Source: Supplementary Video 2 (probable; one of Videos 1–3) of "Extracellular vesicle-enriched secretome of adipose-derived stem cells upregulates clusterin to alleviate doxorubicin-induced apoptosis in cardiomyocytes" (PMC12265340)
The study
The authors test whether conditioned medium and extracellular vesicles (EVs) from mouse adipose-derived stem cells change how cultured cardiomyocytes respond to doxorubicin, a chemotherapy drug that is toxic to the heart. Most experiments use mouse HL-1 cells; this movie belongs to the human cell part.

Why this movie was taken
To record spontaneous beating of cardiomyocytes derived from human induced pluripotent stem cells. Cells were grown for 8 days on coated 96-well plates; doxorubicin treatment was 1 µM for 24 h, and recordings were made before and after treatment. The file does not say which condition this is (probably untreated, doxorubicin, or doxorubicin with EVs). Single inverted phase-contrast view, greyscale, no fluorescent markers, labels, clock or scale bar; 20× magnification. Methods give 10 s per recording; the frame interval is not stated, and many of the file's frames are duplicates.

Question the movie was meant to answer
Do the cells in this field contract spontaneously, and if so how often, how regularly and where?

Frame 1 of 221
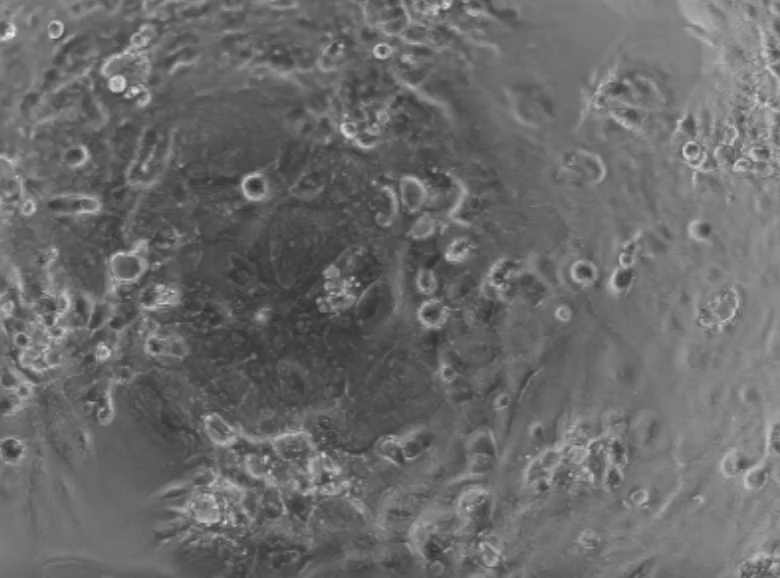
These human iPSC-derived cardiomyocytes form a patchy culture in which thin, well-spread cells join into a sheet, with thicker multicellular clumps along it and smooth stretches with few or no visible cells. In such cells generally, immature membranes with little stabilising inward-rectifier potassium current drift to threshold by themselves, helped by pacemaker current and calcium cycling. Calcium entering through L-type channels then triggers release from the sarcoplasmic reticulum, sarcomeres shorten, and calcium is pumped away so the cell relaxes. Gap junctions can spread each beat, so gaps in the sheet may leave islands beating separately or not at all.

The recording asks whether this cycle runs here, how regularly and where. Doxorubicin could disturb it by damaging DNA through topoisomerase IIβ, stressing mitochondria and upsetting calcium handling; the stem-cell EVs are being tested as a modifier.

At this moment many cells are rounded and bright-edged, and some are granular, lying on or among the flat cells, which suggests weak attachment, stress or death. Plating losses could leave the same picture, so it does not identify the treatment. One still cannot separate contracted from resting cells; the clumps and their attached strands are where shortening should be easiest to see.

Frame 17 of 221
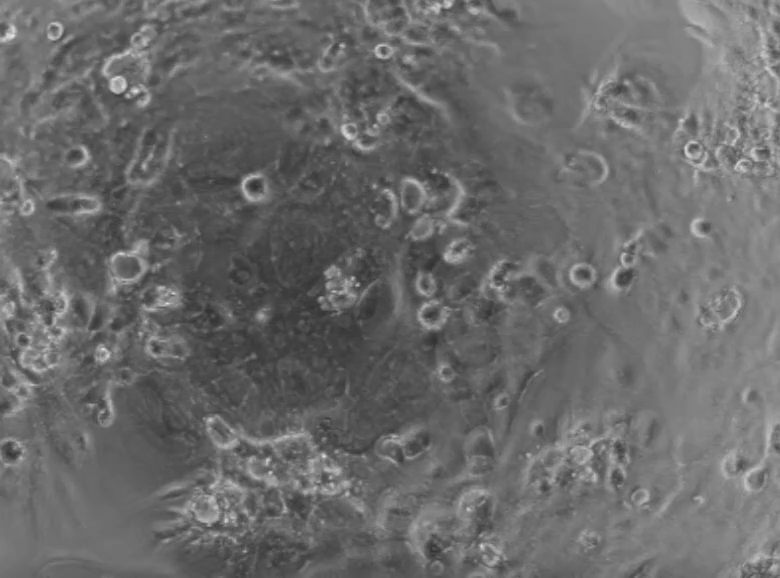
The attached layer finishes one twitch, rests, and starts another, so the cells beat spontaneously. At first the rounded cells along the central sheet's edge sit slightly out toward the smooth stretch and the clump's upper edge sits toward the sheet; both ease back by about frame 8, and the layer then holds still.

At frame 17 it shortens abruptly. The clump beside the cell-poor gap draws in on itself, its upper edge moving down while the large rounded cell low in it moves the other way. The edge cells step toward the sheet's centre and the granular cell toward them, while a far cluster across the smooth stretch moves away. Opposed movements like these cannot come from dish drift.

Brief calcium release is probably shortening sarcomeres in the attached cells, which carry the rounded cells along. Fine folds in the thin layer beside the gap fade at rest and sharpen with the pull, as expected if tension wrinkles it. Several sites shorten within one image update, about 0.2 seconds if the file spans 10 seconds.

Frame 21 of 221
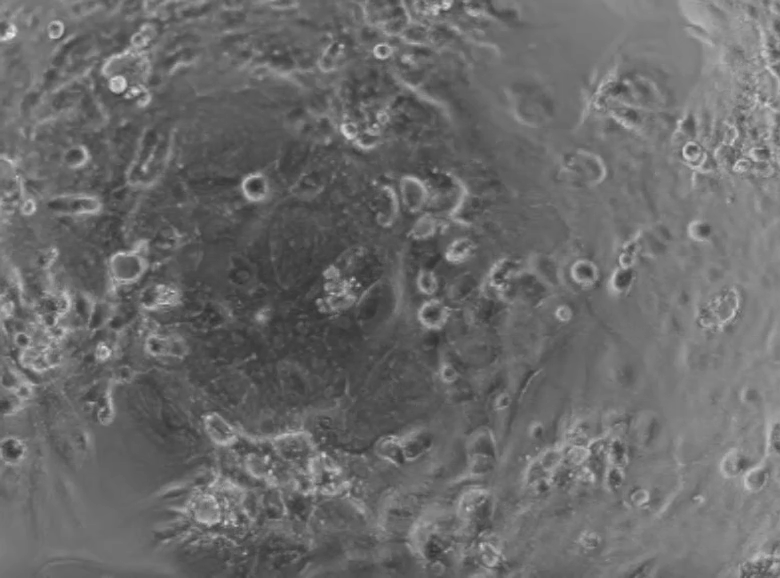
The same beat passes into a second phase, in which the first sites let go while the smooth stretch is pulled short. The clump's upper edge moves back past its resting position toward the sheet, and the granular cell slips back into the sheet's interior. The rounded cells at the sheet's edge step outward while those across the smooth stretch step back toward them, so the tissue between is now shorter than at rest. This is not a new contraction, because the layer had not rested since frame 17.

The folds beside the cell-poor gap stay crisp, so tension probably persists there. Passive recoil alone would be expected to stop near the resting shape; the overshoot suggests that slower or later-contracting cells now stretch those that released first.

In other human stem-cell-derived sheets excitation travels at about 0.2 metres per second (PMC7511828). At that speed it would cross such a field in milliseconds, so the lag probably lies in how fast each region shortens and relaxes, unless coupling here is very poor. Rounded cells keep their shapes, as passengers would.

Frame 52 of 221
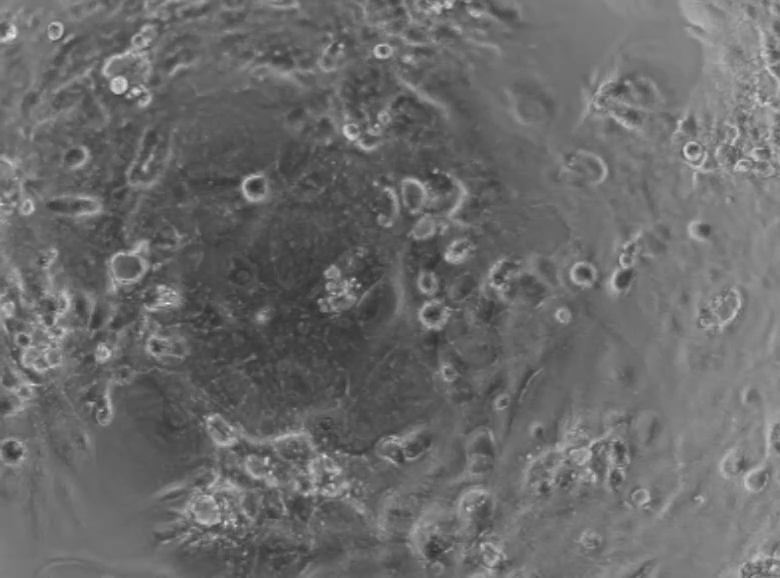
The attached layer relaxes and then completes another full beat. Cells along the central sheet's edge, the granular cell and the clump's upper edge are almost back in place by frames 26–30, and the layer rests. At frame 39 it is pulled again: the clump's large rounded cell moves up into the clump, the edge cells move inward, and the thin layer beside the cell-poor gap draws toward the clump. By frame 43 the edge cells stand outward and the clump's upper edge lies toward the sheet, the same second phase as before; by frame 47 nearly everything has returned, and it rests to frame 52.

The pull comes about 22 frames after the last one began, near one second if the file spans 10 seconds. Calcium was therefore probably cleared well enough to relax the sarcomeres and release again on the next cycle.

Folds beside the gap fade, sharpen with this beat and fade again, while contrast over the granular cell hardly changes. They therefore report local tension better than focus or compression would. No rounded or granular cell detaches.

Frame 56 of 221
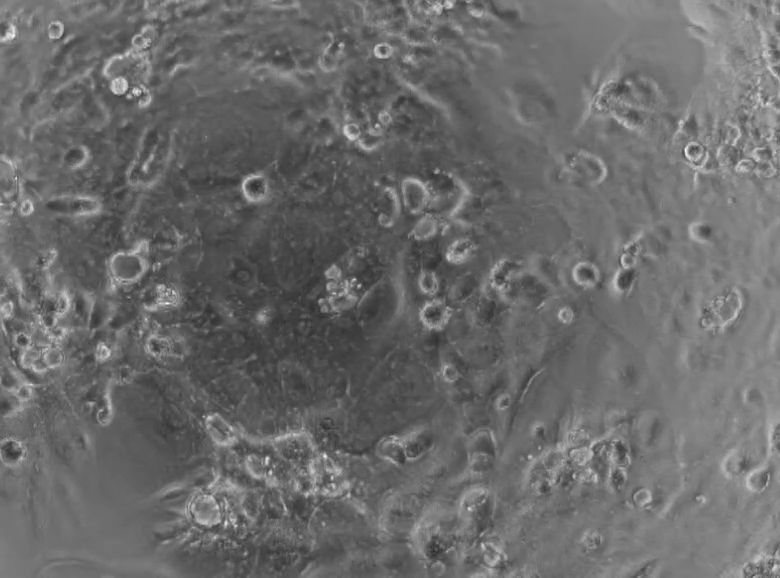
The layer is probably caught near the end of a beat whose shortening was not recorded. At frame 55 the rounded cells at the central sheet's edge and others beside the smooth stretch stand slightly outward, and the clump's upper edge lies slightly toward the sheet. The granular cell and the clump's large rounded cell are already at rest. Earlier beats left the same pattern as they faded, when the first sites had relaxed and the smooth stretch was the last to let go.

The layer was resting one image earlier, only about three frames before. Earlier beats took at least two updates to reach this state, and here detail sharpens everywhere and the field shifts and stretches slightly at the same moment. The recording has therefore probably skipped time, and this trace cannot be used to time a beat.

The uneven residual still favours slow relaxation in the thin cells of the smooth stretch over simultaneous release. Rounded cells keep their shapes and remain passengers.

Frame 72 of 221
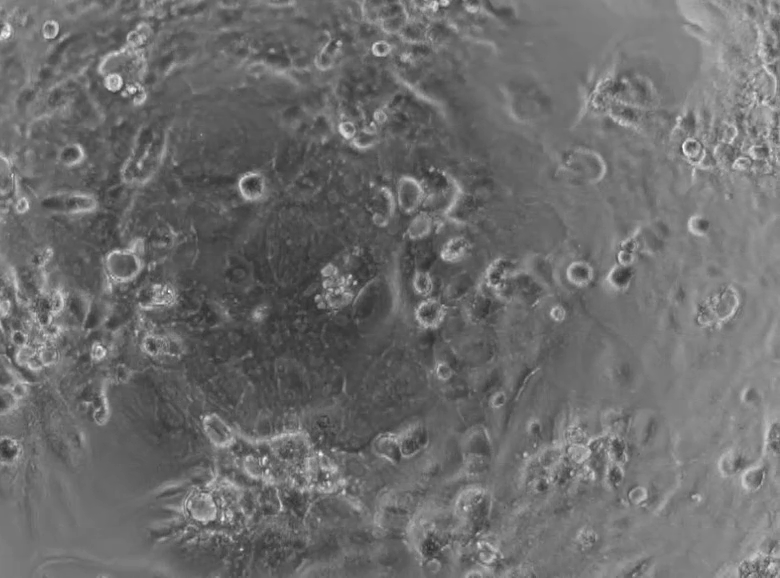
The attached layer contracts anew at the end of this interval. The picture is unchanged from frame 55 to 71, so nothing can be said about the cells then. At frame 72 the whole field jumps together and becomes sharper, which is a stage, focus or recording change and not a beat.

Relative to that common jump, the layer shows the first phase of contraction. The clump beside the cell-poor gap draws in on itself, its upper edge moving down and its large rounded cell up. Rounded cells at the central sheet's edge move inward, the granular cell moves toward them, and the far cluster across the smooth stretch moves away. The sheet's centre, the clump and the far cluster therefore shorten together, while the smooth stretch between is lengthened.

Calcium-triggered sarcomere shortening at several sites explains this better than relaxation, because every site is displaced from its resting place and local area in the clump falls by several per cent. The frozen stretch prevents timing this beat against the last.

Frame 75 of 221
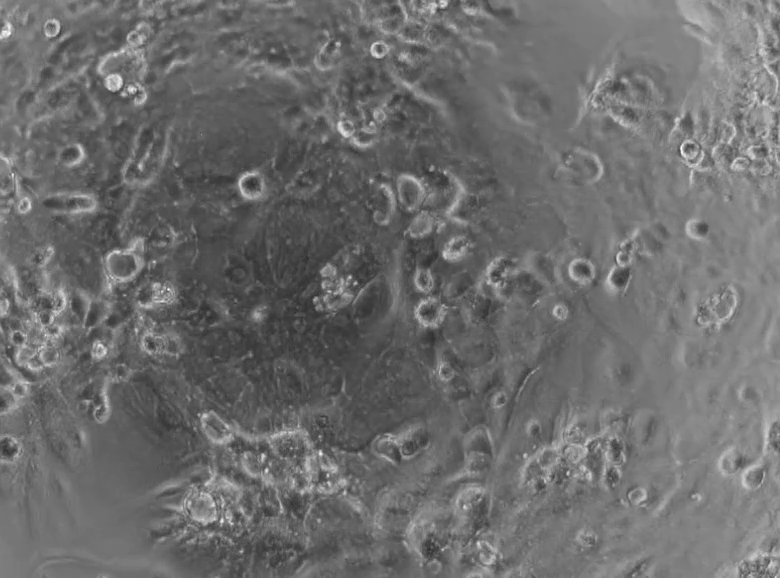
The beat moves from its first sites to the smooth stretch. The clump's upper edge, the granular cell and the far cluster, which had just been pulled, return and pass slightly beyond their resting places. The rounded cells at the central sheet's edge step outward, and those across the smooth stretch step back toward them, so the thin layer between shortens and the strip between the granular cell and the edge is stretched.

This follows the first pull within about three frames, with no rest between, so it is the second phase of one beat, not another beat. The order repeats the one at frames 17 and 21, which makes chance or stage movement very unlikely.

The regions probably relax at different rates: calcium may already be falling in the clump while slower or later-contracting thin cells still shorten. Part of the motion may be passive, because each region pulls on its neighbours. Folds beside the cell-poor gap stay crisp, so tension remains there.

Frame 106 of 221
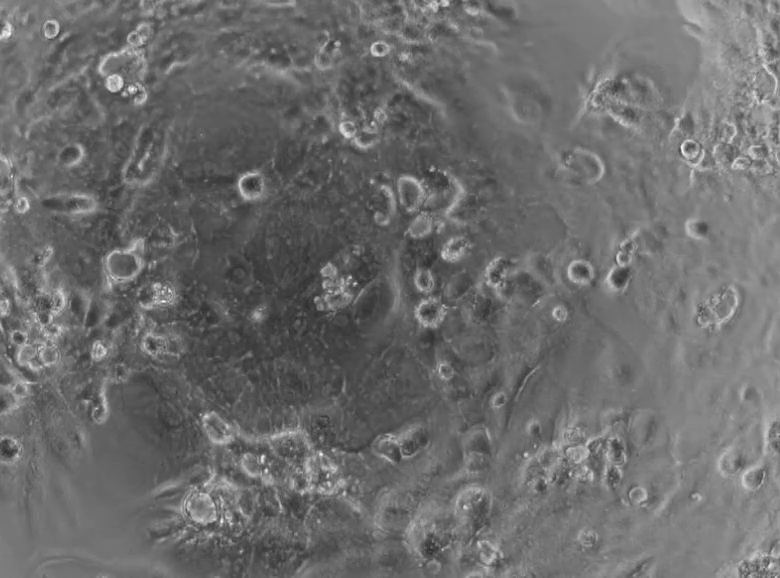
The attached layer relaxes, rests, and completes a whole further beat before resting again. Cells at the central sheet's edge and across the smooth stretch are mostly back by frame 80 and still by frames 83–88. At frame 93 the layer is pulled again: edge cells and their neighbours beside the smooth stretch step outward, the clump's large rounded cell moves upward, and the thin layer beside the cell-poor gap draws toward the clump. At frame 97 some of this remains, mostly around the smooth stretch, and by frames 101–106 everything is at rest.

The beat begins about 21 frames after the last, and its visible pull fades within about eight frames, 0.4 seconds if the file spans 10 seconds. The cells therefore have a clear resting phase, which suggests that calcium is cleared well before the next release.

Folds beside the gap fade, reappear and fade in step with these movements. Contrast elsewhere changes much less, so this is best read as tension in the thin cells, not compression.

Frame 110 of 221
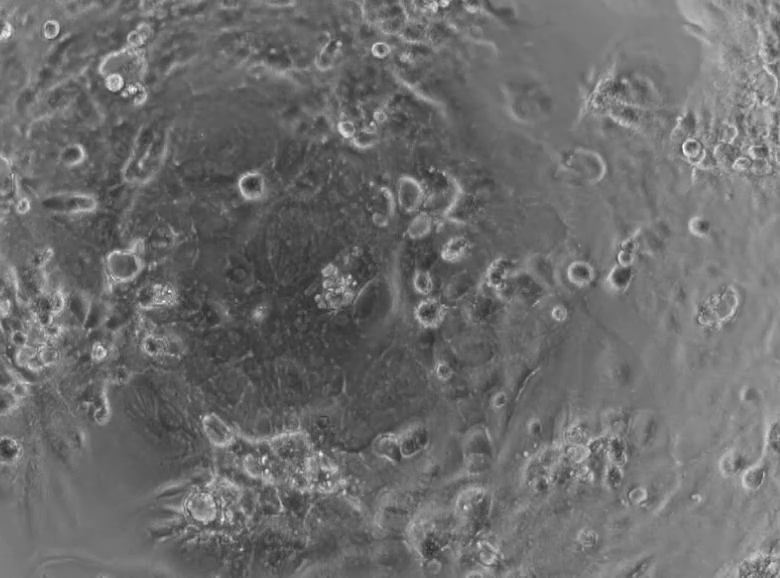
The attached layer contracts again from full rest. The clump beside the cell-poor gap shrinks on itself: its upper edge draws down, away from the sheet, while the large rounded cell low in it moves up and inward. The central sheet's edge cells step toward its interior and the granular cell steps toward them, so the strip between shortens actively. The far cluster across the smooth stretch moves away, so that stretch is lengthened.

Relaxation cannot explain this, because the layer had been still for about nine frames and now every site leaves its resting place. Calcium-triggered shortening at several sites fits, with the smooth stretch yielding between them. Shortening from several places is known in other human stem-cell-derived sheets, even when the electrical wave starts in one (PMC7511828).

Folds in the thin layer beside the gap sharpen at the same moment, while distant detail hardly does, so they mark rising tension. The pull comes about 17 frames after the last began.

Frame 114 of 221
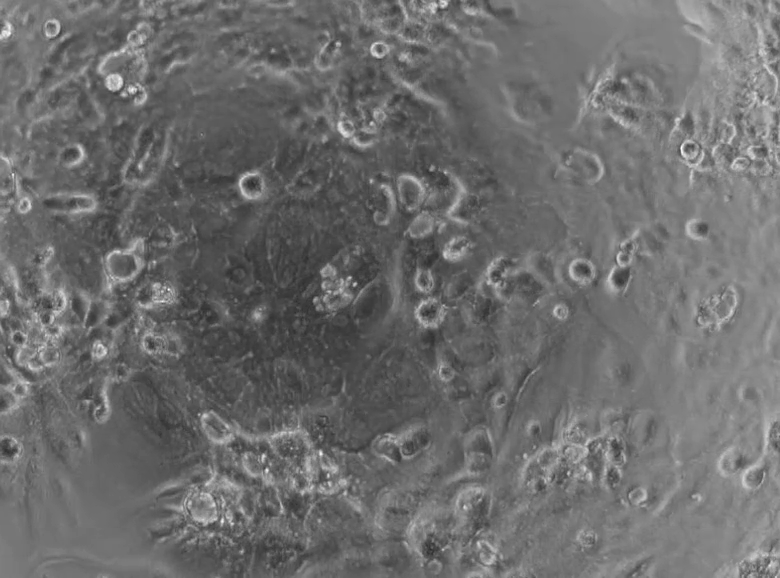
The beat that has just begun passes into its second phase. The clump's upper edge rises past its resting place toward the sheet, its large rounded cell sinks partway back, and the granular cell slips into the sheet's interior. Rounded cells at the central sheet's edge step outward and cells across the smooth stretch step back toward them, leaving that stretch shorter than at rest.

The first sites are therefore releasing while the smooth stretch is short, and the strip between granular cell and edge, which shortened a moment ago, is now stretched. Calcium is probably already falling in the faster-relaxing sites. The thin cells of the smooth stretch may generate the later pull, or may be drawn together by neighbours.

The same two-step order was seen at frames 17–21 and 72–75, so the same attached cells probably take the same part in each beat. Folds beside the cell-poor gap remain crisp, so tension there outlasts the clump's own shortening. Rounded cells keep their shapes as passengers.

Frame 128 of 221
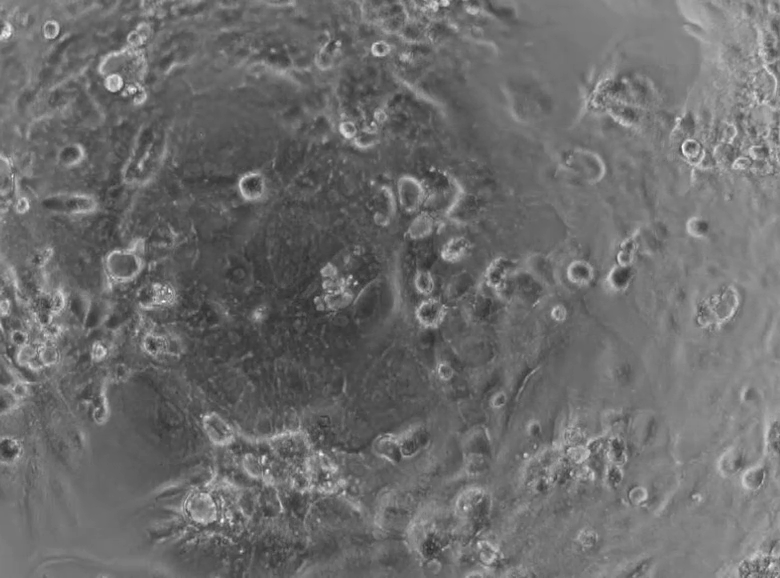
The attached layer relaxes fully, rests briefly and begins another beat. By frame 119 the central sheet's edge cells, the granular cell and the clump's upper edge are nearly back, and by frame 123 they are still. The relaxation takes about five frames, a quarter of a second if the file spans 10 seconds, with calcium probably returning to the sarcoplasmic reticulum and leaving the cell.

At frame 128 the layer is caught just starting to shorten. The clump begins to draw in on itself, its upper edge moving down and its large rounded cell up, and the far cluster moves away across the smooth stretch. The granular cell has barely moved, although in full beats it moves as much as they do. The sites therefore probably do not rise in step, either because activation reaches them at slightly different times or because they shorten at different speeds.

Folds beside the cell-poor gap fade as the layer relaxes and have not yet returned. This onset comes about 18 frames after the last.

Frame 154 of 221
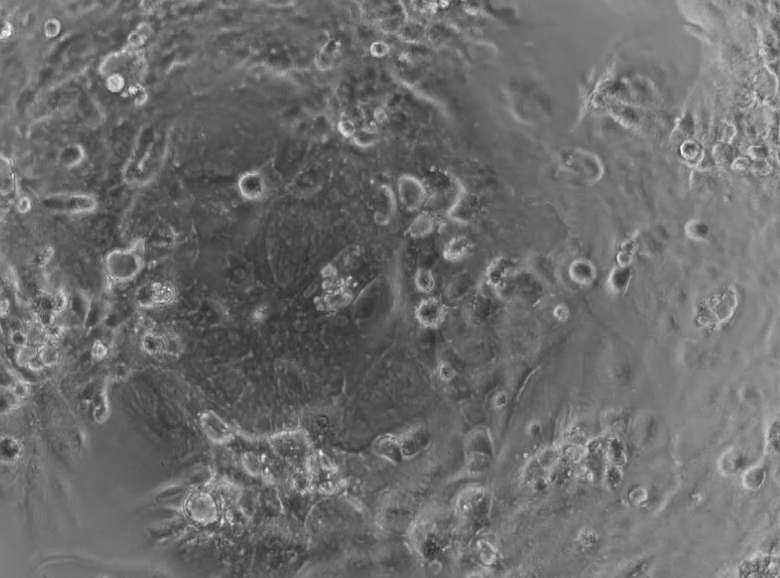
The attached layer finishes the beat that was starting, rests, and contracts again. At frame 132 the second phase is in place, with cells beside the smooth stretch pushed outward, the clump's upper edge toward the sheet and the folds beside the cell-poor gap crisp. By frame 141 the layer is at rest.

At frame 149 it is pulled once more: the clump's upper left corner and the thin layer beside the gap draw downward, the large rounded cell moves up, and the edge and granular cells move toward each other. By frame 154 the clump's upper edge and granular cell have passed beyond their resting places and the edge cells stand outward. The smooth stretch is again the later part to shorten.

Two beats thus fall in this interval, with the second starting about 21 frames after the one before. No cycle is skipped here. Repeated calcium release at the same sites, with recovery between, explains the recurrence; folds sharpen with each beat and fade in the rest between them.

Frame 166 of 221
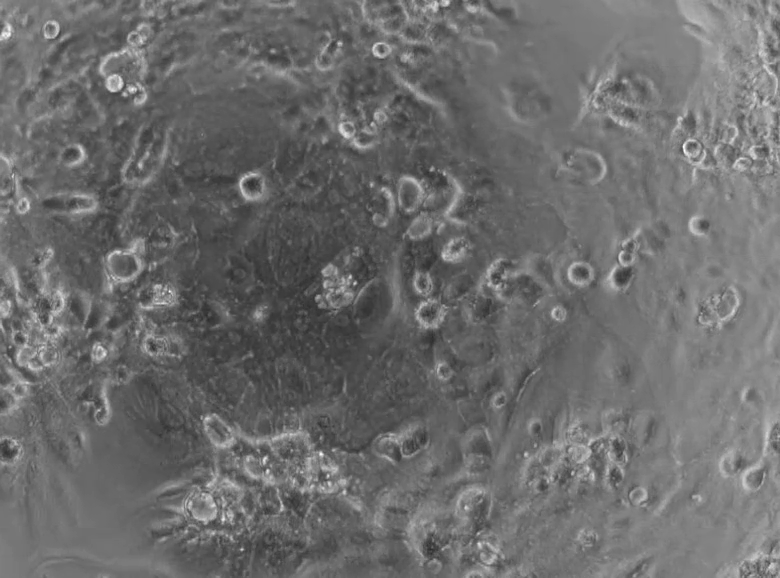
The attached layer relaxes, rests, and contracts strongly again. By frame 158 the central sheet's edge cells, the granular cell and the clump's upper edge are back in place, and they stay still through frame 162 and up to the next step.

At frame 166 the first phase of a new beat appears in one image update. The clump draws in on itself, its upper edge moving down and its large rounded cell up. The edge cells step inward, the granular cell moves toward them, and the far cluster moves away, stretching the smooth stretch. A recoil would bring the cells toward rest; here they leave it, so this is renewed calcium-triggered shortening.

Folds beside the cell-poor gap fade at rest and begin to sharpen with the pull.

Onsets since frame 72 are now about 21, 17, 18, 21 and 17 frames apart, and images update only about every four frames. These spacings fit one nearly regular rhythm near 70 per minute if the file spans 10 seconds.

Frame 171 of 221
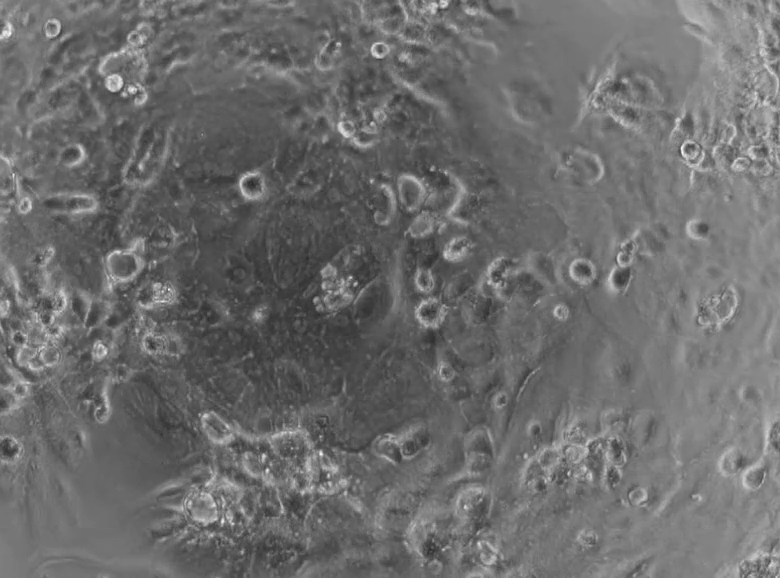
The beat that began at frame 166 passes into its second phase. The clump's upper edge rises past its resting place toward the sheet, its large rounded cell sinks partway back, and the granular cell slips into the sheet's interior. Rounded cells at the central sheet's edge step outward and those across the smooth stretch step back toward them, so that stretch becomes shorter than at rest.

The layer did not rest in between, so this is one beat and not an early second one. The clump and the sheet's centre probably relax first, while slower or later-contracting cells hold the smooth stretch short and stretch the strip beside it.

The change appears within one image update, about 0.2 seconds if the file spans 10 seconds, so its true speed is hidden. Folds beside the cell-poor gap sharpen further, which supports tension there outlasting the clump's shortening. Rounded cells again keep their shapes.

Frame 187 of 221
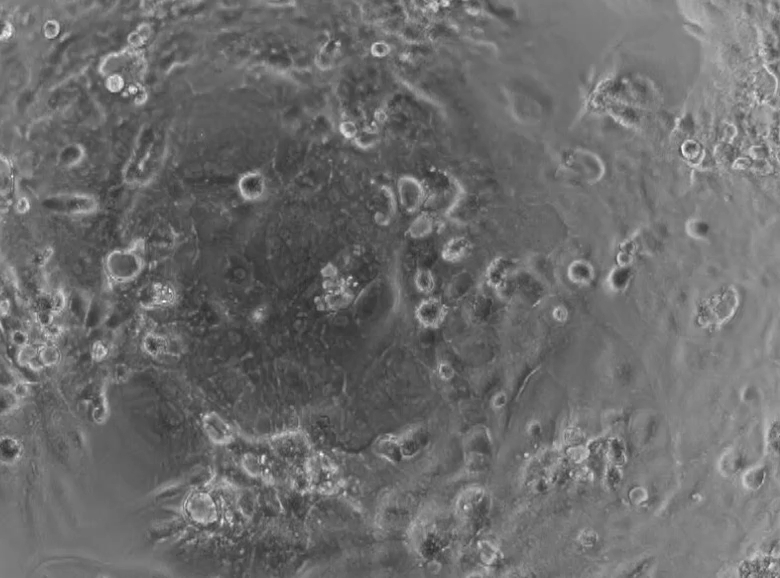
The attached layer relaxes quickly and then rests. By frame 175 the central sheet's edge cells, the cells across the smooth stretch, the granular cell and the clump's upper edge are almost back in place, and by frames 184–187 they are still. Calcium is probably cleared by SERCA and sodium–calcium exchange, letting sarcomeres lengthen and the layer recoil.

Folds beside the cell-poor gap fade at the same time, much more than detail over the granular cell or the rounded cells. This fits falling tension in the thin layer, as in earlier beats.

The picture does not change from frame 176 to 183, so that part of the rest was not sampled. On a rhythm of 17–21 frames the next beat is due about now, and its absence at frame 187 says only that it has not started or that the recording is running slightly late. Rounded cells keep their shapes and none detaches.

